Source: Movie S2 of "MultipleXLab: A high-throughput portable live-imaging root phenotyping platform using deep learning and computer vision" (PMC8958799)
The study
The authors build a portable imaging system from a consumer digital camera, macro lenses, motorized rails and 3D-printed plate holders, and use it to film seeds and roots over time and measure them by image segmentation.

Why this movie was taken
It is a time-lapse demonstration of the camera setup on living plants. It is an edited film with more than one clip. It opens on Arabidopsis thaliana seeds in rows on a dark background with pale grid lines (on-screen title; scale bar 2.5 mm). A later clip shows roots close up on a dark woven mesh, probably tomato in the mini-rhizotron, a soil-filled dish covered by 100 µm nylon mesh that keeps roots visible at the surface; the last frame carries no species label. Colours are natural reflected light; there is no fluorescent marker. The text cites about three days of filming for Arabidopsis and up to 14 days for tomato; the frame interval is not stated for this movie.

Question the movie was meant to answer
Can this setup follow seeds and roots over days without disturbing them, and what changes are visible, where and when?

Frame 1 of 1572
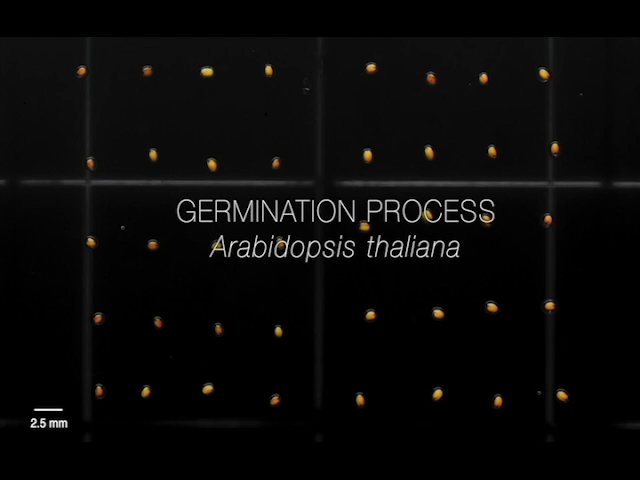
Forty Arabidopsis seeds lie here ungerminated, each an intact oval with no radicle showing. Each seed packs a folded embryo, with cotyledons, hypocotyl and radicle, inside a thin living endosperm and a dead testa whose tannins give the seeds their pigmented look against the dark background. A faint clear rim surrounds many seeds, probably hydrated mucilage released by the coat or a film of water, so imbibition may already have begun, although a single frame cannot show water uptake.

In Arabidopsis generally, wetted seeds swell and restart respiration and protein synthesis from stored mRNA. Falling abscisic acid and rising gibberellin then remove DELLA repressors, the endosperm over the radicle tip weakens, and cells of the lower hypocotyl and radicle transition zone elongate. The testa splits first, then the endosperm, and the radicle emerges; root hairs and greening cotyledons follow, fed at first by stored oil and protein.

The film tests whether these steps can be followed seed by seed without disturbance. Wide spacing leaves each root room to grow and be assigned to its own seed. Seeds differ in shade and orientation, possibly reflecting coat pigment or lighting, but nothing yet predicts which will germinate first.

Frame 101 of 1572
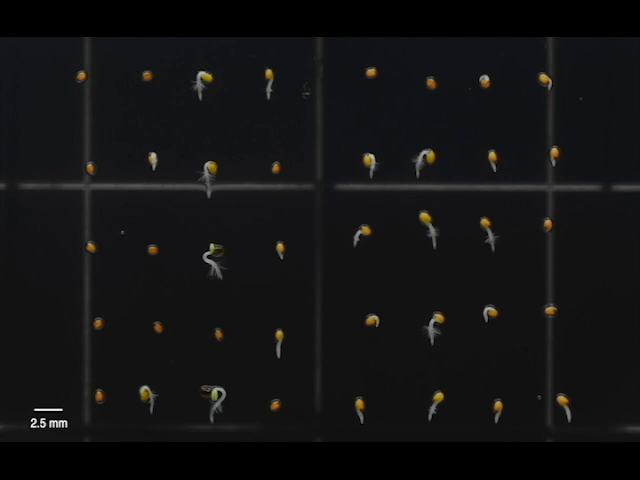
Germination is well under way but unevenly: about 25 of the 40 seeds now show a radicle, while about 15 remain closed. The first tips broke through early and others followed one by one, suggesting each embryo crosses its own hormonal and endosperm-weakening threshold. My remark that nothing predicted the order needs revising: paler seeds have mostly led and darker ones lagged, perhaps because of coat tannins, dormancy or seed lot, or because the pale seeds' testas had already split.

Radicles that exited sideways or upward have bent until most tips point the same way, consistent with gravitropism on an upright plate; typically, root-cap statoliths redirect auxin and slow growth on the lower flank. The leading roots have since sprouted hairs, behind bare growing tips, adding surface for water uptake and anchorage. In the two most advanced seedlings, hypocotyl growth has freed greening cotyledons beside the shed coats, probably beginning the shift from stored oil to photosynthesis.

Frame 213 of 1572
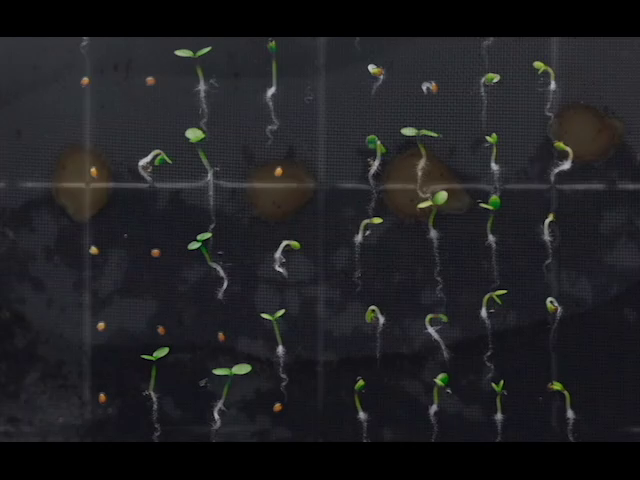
The germinated plants are becoming free-living seedlings. Roots lengthened first; then, mainly in the second half of the interval, hypocotyls shot up, apical hooks opened and cotyledons slipped out of their coats, spread and greened. In Arabidopsis, light restrains PIF transcription factors and COP1 and stabilises HY5, promoting hook opening and chloroplast development; the rapid hypocotyl rise is probably mostly cell expansion. Many roots now wave as they descend, perhaps through touch and gravity responses to the medium.

Four more seeds germinated, making 29 of 40; the latest still has a short radicle while the leaders have open cotyledons. Coat colour at the start separates the outcomes strongly. Of 12 clearly redder-brown seeds, 10 remain closed and the other two germinated late, whereas 22 of 23 yellower seeds that could be judged have germinated. All 11 closed seeds lie in the four left-hand columns, but the yellow seeds there germinated too, so position alone explains little. Coat tannins promote dormancy and viability in Arabidopsis (PMC7702108), so deeper dormancy is possible; a different seed lot, low viability or coats already stretched or split in the leaders would fit as well.

The large brown bodies and mesh belong to the dissolving-in next clip, probably tomato seeds.

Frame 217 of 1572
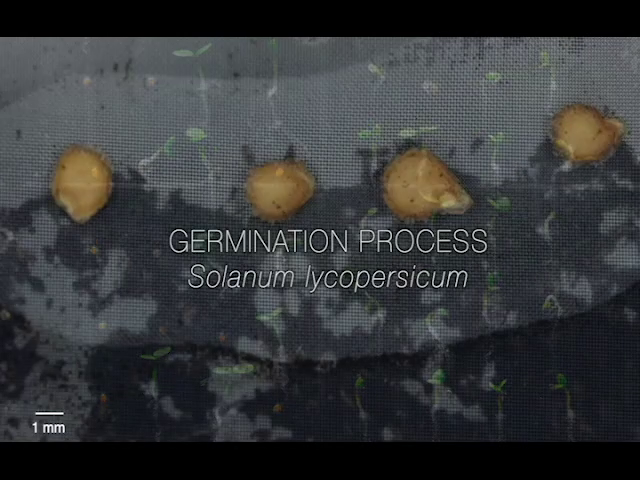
The subject is now tomato: the title confirms *Solanum lycopersicum*, so four new seeds, each about 2 to 2.5 mm across, begin their own sequence. The switch is an edit, and the fading seedlings overlaid on them are still Arabidopsis. One of these, a late seedling in the second column, has straightened its arched hypocotyl and raised its cotyledons, so hook opening was still under way.

No tomato seed shows a clear radicle. The seeds' fuzzy margins fit the hair-like outer-wall remnants of the tomato testa. Several taper to a point, probably the micropylar end where the radicle tip lies; the third seed has a pale, creased tip, which could be an early split or just coat structure.

In tomato generally, a thick endosperm encloses the coiled embryo, and its micropylar cap must be softened by gibberellin-induced enzymes such as endo-β-mannanase, alongside expansins, before the radicle can push through. The seeds probably draw water through the mesh from the patchy, moist soil behind it.

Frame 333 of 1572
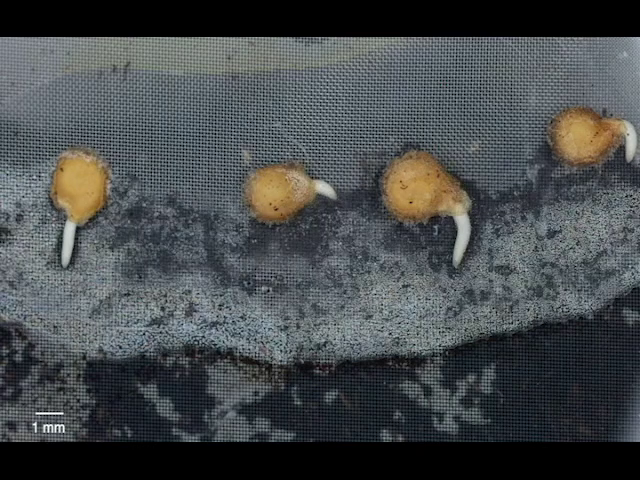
All four tomato seeds have now germinated, each pushing its radicle through the tapered end, which supports that being the micropylar end. The third seed led, so its pale, creased tip was probably already splitting. The first and fourth followed close together, and the second came last, so endosperm-cap softening probably reached its threshold at different times. The pale collars at the radicle bases may be stretched endosperm or torn coat.

The leading radicle is now about 2 mm long, and growth this early is probably mostly elongation of embryonic cells. The fourth radicle emerged sideways and slightly upward, then curved sharply down; the second has just begun to bend. This fits gravitropism, with auxin restraining growth on the lower flank. The radicles remain smooth, with no root hairs visible at this scale.

The mesh turned pale and speckled three times at equal spacing, clearing after each of the first two, and is now clearing again. The regular return suggests condensation following some cycle of temperature, light or humidity. The first and fourth radicles were already out before the first of these episodes, and the second came into view as it cleared, so water did not simply trigger emergence.

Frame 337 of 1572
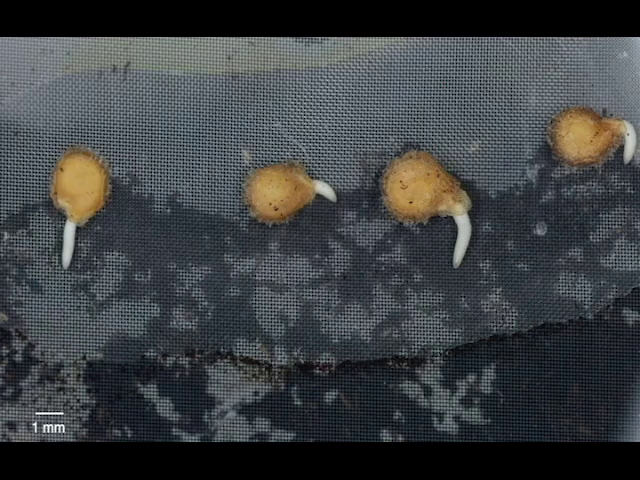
The tomato radicles barely advance over these four frames, while the water around them seems to redistribute. The second radicle's tip points slightly further down, consistent with its gravitropic bend continuing. Any added length in the four roots is at most about 0.1 mm, too little to rank their growth rates.

The pale speckling clears almost at once across the mesh, leaving dark areas with filled-looking pores around patches where the pores stay open. A whitish bloom also fades from the first and second seed coats. This speed and reversibility argue against mould and favour fine condensation droplets that merged into a film, drained or evaporated, although rewatering or a change in lighting cannot be excluded.

Radicle cells expand by turgor as their walls loosen, and these roots, still without visible hairs, probably take up water through bare epidermis and the seed's contact with the mesh. No growth burst accompanies the change, so a link between surface wetness and emergence remains unsupported.

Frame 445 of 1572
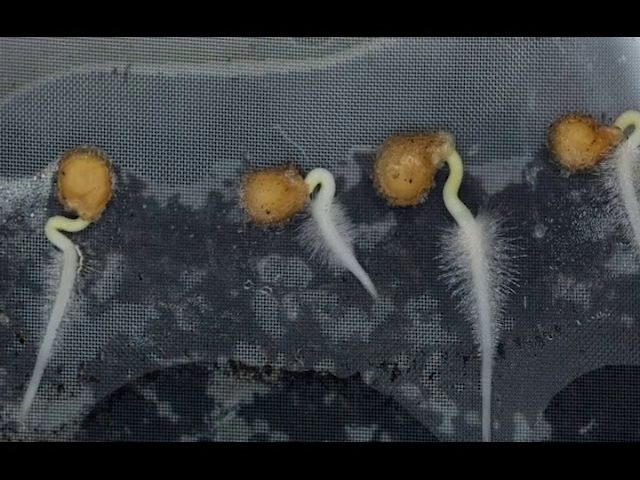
The tomato radicles are becoming absorbing roots, and the hypocotyls have begun to lift the seedlings. The leading third root grew hairs first, initially on its outer flank and then all round; the first and fourth followed and the second came last, echoing germination order. Each tip stays bare, as expected where cells still divide and elongate. Maturing epidermal cells behind it make the hairs by tip growth, typically promoted by auxin and ethylene, widening contact with the wet mesh.

Above the hairy collar, the smooth hypocotyls have bent into arches and turned yellow-green, suggesting early greening. With the roots probably anchored by hairs, hypocotyl elongation has swung the third seed's tapered end upward; all cotyledons remain enclosed. The first and second roots still slant, so gravity is not their only guide; mesh friction or pushing from the hypocotyls may contribute.

The third root reached about 6 mm, then exceeded 11 mm in the last sixth of the interval. The mesh background also changed abruptly then, so a time gap is likelier than a growth burst.

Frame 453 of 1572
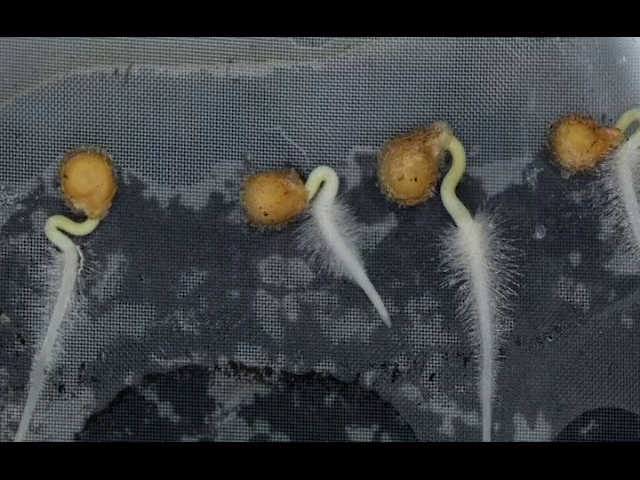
The tomato roots elongate from their tips while hypocotyl growth continues to turn the seeds. The second root's tip advances steadily by about 1.2 mm, against at most 0.1 mm over the earlier four-frame interval. Part of this rise may come from more time passing between frames after the recent scene changes, because condensation now also returns at about half the earlier frame spacing; a true speeding-up is therefore possible but not shown. The first root grows out of view; the third's tip was already outside it. On the second root, the hairy collar stays in place as the bare tip advances, so new length comes from cells near the tip. Expanding cells there probably push it onward, while the hairs help anchor the older root.

The third hypocotyl lengthens and its tapered seed end swings further upward; the first seed also shifts slightly. All cotyledons remain enclosed.

The pale bloom returns, then clears, with droplets merging near the third root. It veils the second root's hairs, which reappear intact, but spares seed centres. It is therefore probably condensation on a transparent cover touching the seeds, rather than mainly on the mesh as I implied earlier.

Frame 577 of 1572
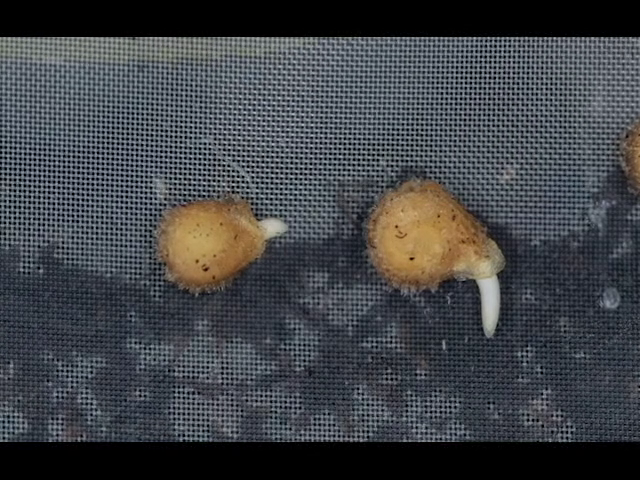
Before the film rewinds, the tomato roots keep growing from their tips. The second root lengthens strongly, and new hairs appear below its old collar as cells behind the bare tip mature. The hypocotyls arch further, but the cotyledons remain enclosed.

The label then announces a close-up replay, so the return to closed seeds is no reversal, and the larger seeds reflect zoom, not swelling. The third seed's tapered end already bulges pale beyond the brown coat. The radicle then breaks through its lower side, leaving a pale collar, which strengthens my earlier reading of a splitting tip: the collar is probably stretched endosperm, perhaps with torn inner coat, weakened until radicle turgor could rupture it. The radicle grows steadily from about one-third to two-thirds of the seed's width, heading down and still hairless.

The second seed stays closed throughout this growth, then extends a short sideways radicle that has not yet bent down. Being the same seeds, this confirms their order but adds no independent germination.

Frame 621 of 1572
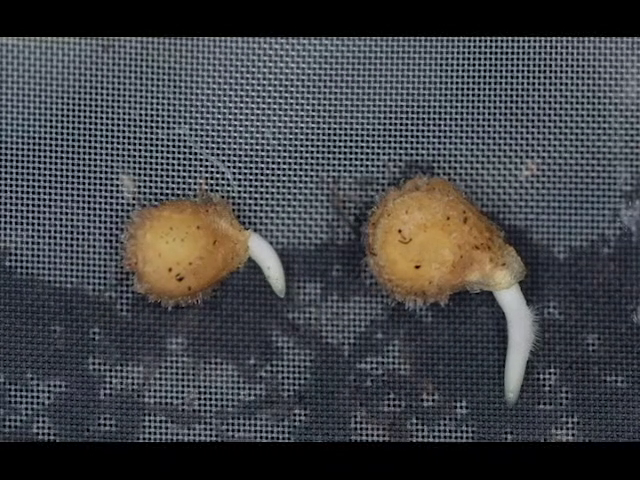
The second tomato radicle now turns from sideways toward gravity, while the third begins making root hairs. Allowing for a slight zoom, the second grows from about one-quarter to three-fifths of its seed's width. It bends gradually as it lengthens, consistent with statolith-directed auxin slowing elongation on the lower flank; growth and bending therefore proceed together.

The third radicle lengthens from about two-fifths to seven-tenths of its seed's width. Its tip first swings past vertical toward the seed, then points almost straight down, perhaps correcting an overshoot. Hairs appear late, as a faint fringe that quickly lengthens on the outer, convex flank, while the tip stays bare. The replay thus confirms the one-sided start. Uneven auxin, curvature or local moisture could favour that flank; hairs hidden against the mesh or opposite side cannot be excluded.

Condensation forms and clears three times at equal spacing while both roots keep growing, further weakening any link between visible droplets and growth bursts.

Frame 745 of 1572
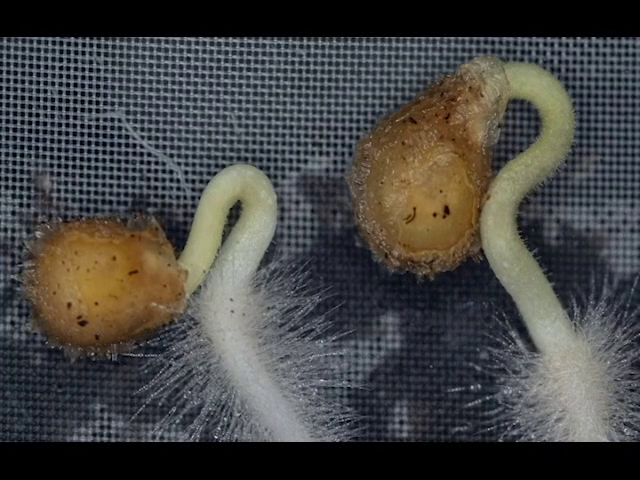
The tomato seedlings are shifting from emergence to anchorage and lifting, with the second repeating the third's sequence later. The second radicle turns nearly straight down, then slants away despite gravity, perhaps deflected by friction or the shifting shoot. Its hairs start on the seed-facing flank, then surround the root. The third's began on the opposite side, yet both flanks were convex, which favours a link with bending over one-sided local moisture, though two roots cannot prove it.

Once hairs are established, the hypocotyls rise; much of the change falls at two abrupt scene changes, so its speed is uncertain. The second buckles into a tight loop while its seed hardly turns; the third elongates into an S and swings its seed's tapered end upward. Hairs probably hold the root while the coat grips the cotyledons, so elongation between them bows the stem, alongside uneven auxin-driven growth in the hook. Both stems become yellow-green, consistent with early chloroplast development, and the third bears short hairs, probably trichomes. The cotyledons remain enclosed, perhaps still drawing on endosperm reserves.

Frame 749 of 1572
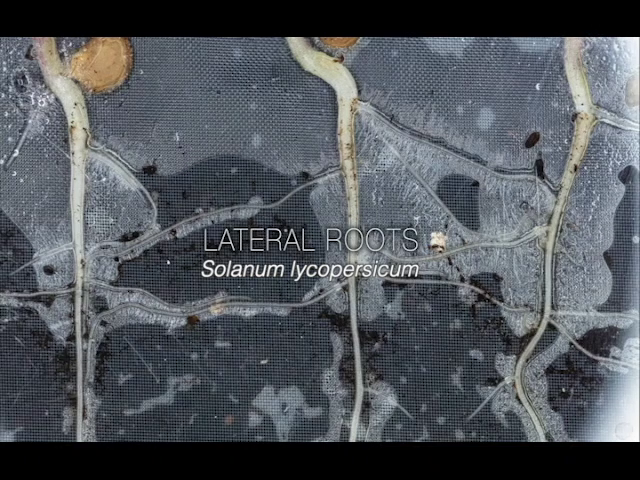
The film cuts to much older tomato plants, which are now building branched root systems; nothing shows that they are the seedlings followed earlier. Three thick, yellowish primary roots run downward, with laterals leaving at several levels. Many laterals run sideways or gently slanted, some reaching toward or across a neighbour's root, so they explore soil that the primaries bypass. Over the few frames of this clip, I can detect no clear growth.

In other work, laterals begin when auxin primes pericycle cells deep in the primary root, usually beside xylem poles. These divide into a primordium, and overlying cells loosen to let it out. Young laterals typically hold a gravity set-point well off vertical, which would explain the shallow angles.

Root hairs form bands along several laterals, while the old primaries look largely bare, so absorption has probably shifted partly to younger branches. The pale patches around the roots may combine hairs with water trapped under the cover. A purple tinge on one upper axis is probably anthocyanin.

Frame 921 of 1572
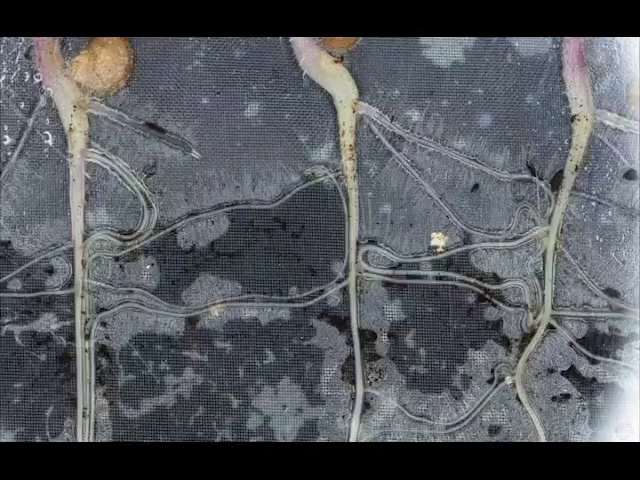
The root systems are filling the gaps between the plants, as existing laterals lengthen and new ones emerge. Laterals that reach a primary turn down beside it, double back or buckle into small loops, mostly early in the interval. One that reaches the middle plant's primary instead climbs shootward along it, crosses a higher lateral, then almost stops. The thick root is probably an obstacle in the thin space under the cover, so touch and continued pushing bend the lateral, with gravity only one influence; in Arabidopsis, bending at a barrier is not merely passive but needs uneven auxin (PMC6972528).

Later, the left plant sends out a lateral near the base of its stem. It breaks through as a bare, pointed peg, gains hairs at its base, then extends obliquely with its tip ahead. Branching thus continues high on the axis while the laterals lower down have nearly stopped; a dormant primordium or newly divided pericycle could be the source.

All three upper axes redden and the left one clearly thickens, probably through anthocyanin accumulation (often light-induced) and cambial growth. The pale film shifts while the roots stay put, supporting trapped water. My earlier "explore soil" needs correcting: these roots spread over the mesh, though their hairs may reach soil through its pores.

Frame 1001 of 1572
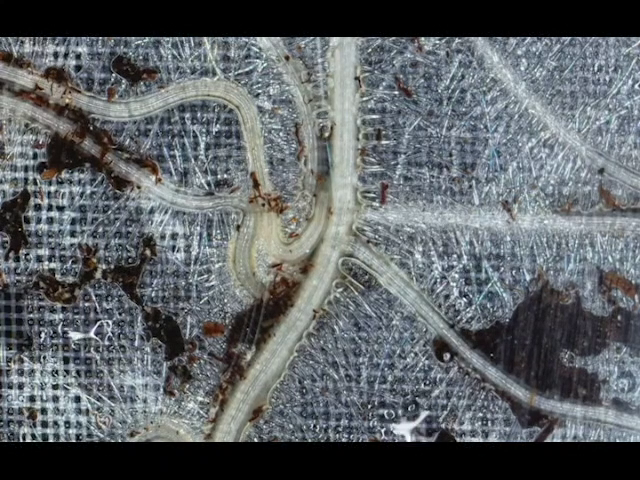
The film goes back and replays, closer up, the right plant's lower junction from the view just seen, where laterals pack into a corner against its primary root. An earlier lateral already bends down there. A second then arrives from the same side, arches, and turns down into the same pocket. Its thick end then seems to curl up beside the primary, probably because continued tip growth pushes it around the trapped bend against gravity. A lateral running down along the primary also bows outward, while a faint hairy root extends obliquely on the far side. Most extension comes early; afterward the roots mainly yellow, perhaps through maturation, with little added length. These are the same events as in the wider view, not a later stage.

Individual root hairs now fill the spaces between roots and probably widen water and mineral uptake. A sharply edged dark area suddenly shows hairs across it, so a retreating water film probably unmasked many of them. I therefore revise my trapped-water reading: many pale patches are probably hair mats in air, and dark ones wetter mesh. Absence of visible hairs need not mean a bare root.

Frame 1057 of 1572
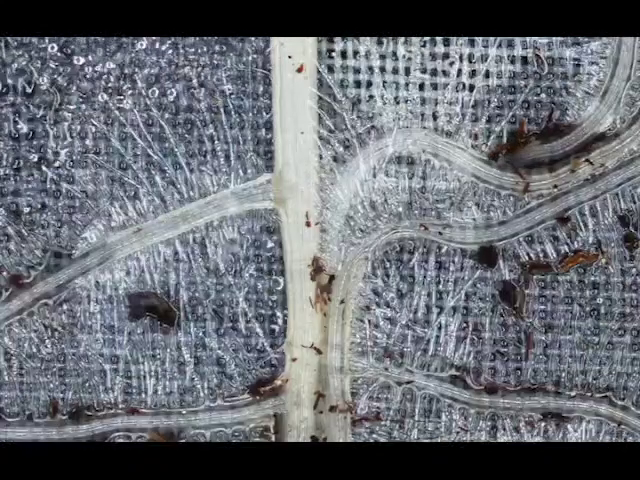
A younger lateral root is growing by its tip along the inner side of an older one. This is the left plant, replayed closer up from the start of the wider view, and both laterals arc back toward their own plant's stout primary root. The young tip follows its neighbour downward, then bends in toward the primary, separating slightly before reaching debris in the older root's lower bend. Most of its advance comes early, and later growth is somewhat slower. Root-cap touch signalling, reduced growth on the inner flank and simple confinement could all contribute; slowing could reflect crowding or humidity.

Hairs appear progressively behind the bare tip, mainly on the flank facing open mesh. Beside the primary, hairs radiate from a compact hairy spot and seem to lengthen. An emerging lateral is unlikely, since the wider view followed this spot further and no lateral grew there; condensation coarsens and then clears, so some of the lengthening may be unmasking.

The final view shifts down the same primary, where another lateral meets it and turns down alongside. This is a different junction from the right plant's crowded one, so deflection by a thick root is a recurring pattern.

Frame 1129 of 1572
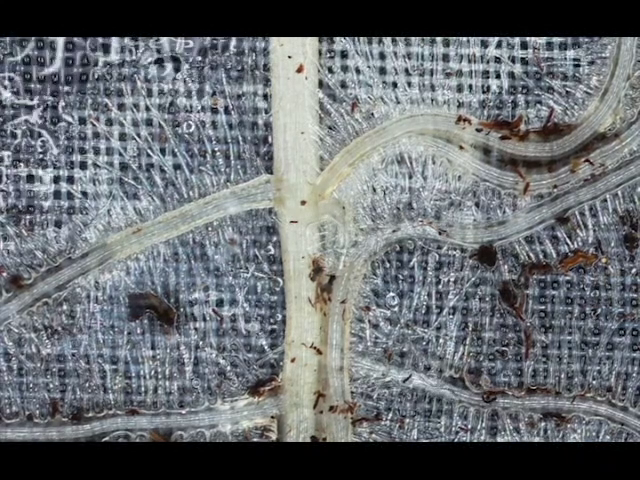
The younger lateral pushes past the debris and runs along the upper side of the older lateral's arch until it meets the primary root. It covers most of this distance in the first half, then advances more slowly once at the primary, where its pale end seems to turn down into the pocket between the roots. Overlapping roots and hairs hide the exact tip. Turgor-driven expansion behind the tip probably supplies the push, with some debris shifting as the root passes. Debris was therefore at most a brief check; it slowed the root without halting it, and contact with the primary is the more lasting limit.

The root first climbs over the arch, against gravity. Guidance by its neighbour, or the lateral's weak gravity response, probably outweighs downward bending until the primary blocks it.

On the opposite side, an established lateral yellows slightly without obvious thickening. Its long, fanned hairs keep nearly constant lengths while water patches come and go, so they are probably mature; clearer hairs here mainly reflect unmasking.

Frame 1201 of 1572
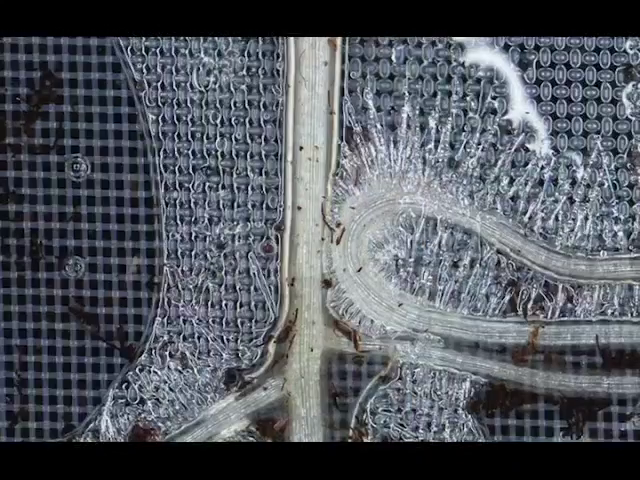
Two lateral roots of the right plant buckle where they meet its primary root. The view is a closer replay from the start of the wider scene, at the junction just above the crowded one, so it adds detail but no independent event. Early on, the pale lateral entering above lengthens, rises into an arch and turns a limb down toward the primary. Soon afterward the lateral running down beside the primary bows outward, carrying hairs or wet strands that bridge to the primary, then largely keeps its shape while its upper limb becomes clearer and thicker-looking. Both probably keep elongating while their ends are held by the junction, neighbours and hairs. A straighter lateral between them hardly moves, so the buckling is local. Below, another arched root enters the view late.

On the primary's far side, the oblique root's hairs become more distinct as condensation changes, so growth and unmasking cannot be separated.

The film then cuts to the middle plant's primary, where a lateral has made a hairpin and doubled back. Hairs fan from its outer bend and crowd inside. This adds a different outcome to the downward turns, probably again from contact and confinement, though the turning itself is not shown.

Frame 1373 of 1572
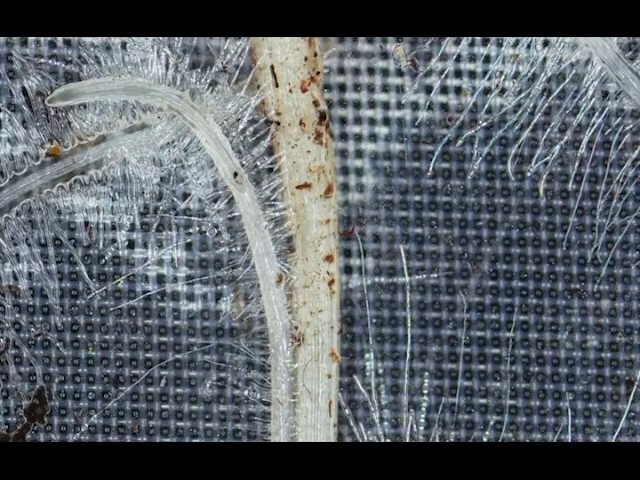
A young lateral root grows shootward along the middle plant's primary root, against gravity, since the wider view shows the shoots above. This is the climb already seen there, now close up. The root enters beside an older lateral on the side opposite the hairpin and climbs rapidly along the primary. At another lateral it crosses over, bends away and runs back along that root's upper side. The tip then slows, almost stopping late in the interval. Its neighbours probably act as walls under the cover: turgor-driven expansion behind the tip pushes it on, while touch signalling and weak lateral gravitropism allow these turns. In the wider view this tip barely advances after crossing, while the left plant's new lateral emerges and grows steadily, so the slowing is probably real and local rather than uneven frame timing.

Hairs follow behind the bare tip, first on the flank facing open mesh, then densely around the bend, where growth exceeds simple unmasking. By contrast, long isolated hairs across the primary keep their ends in place while droplets come and go, so they are probably mature. The hairpin also holds its shape while in view, so active growth is confined largely to the newcomer.

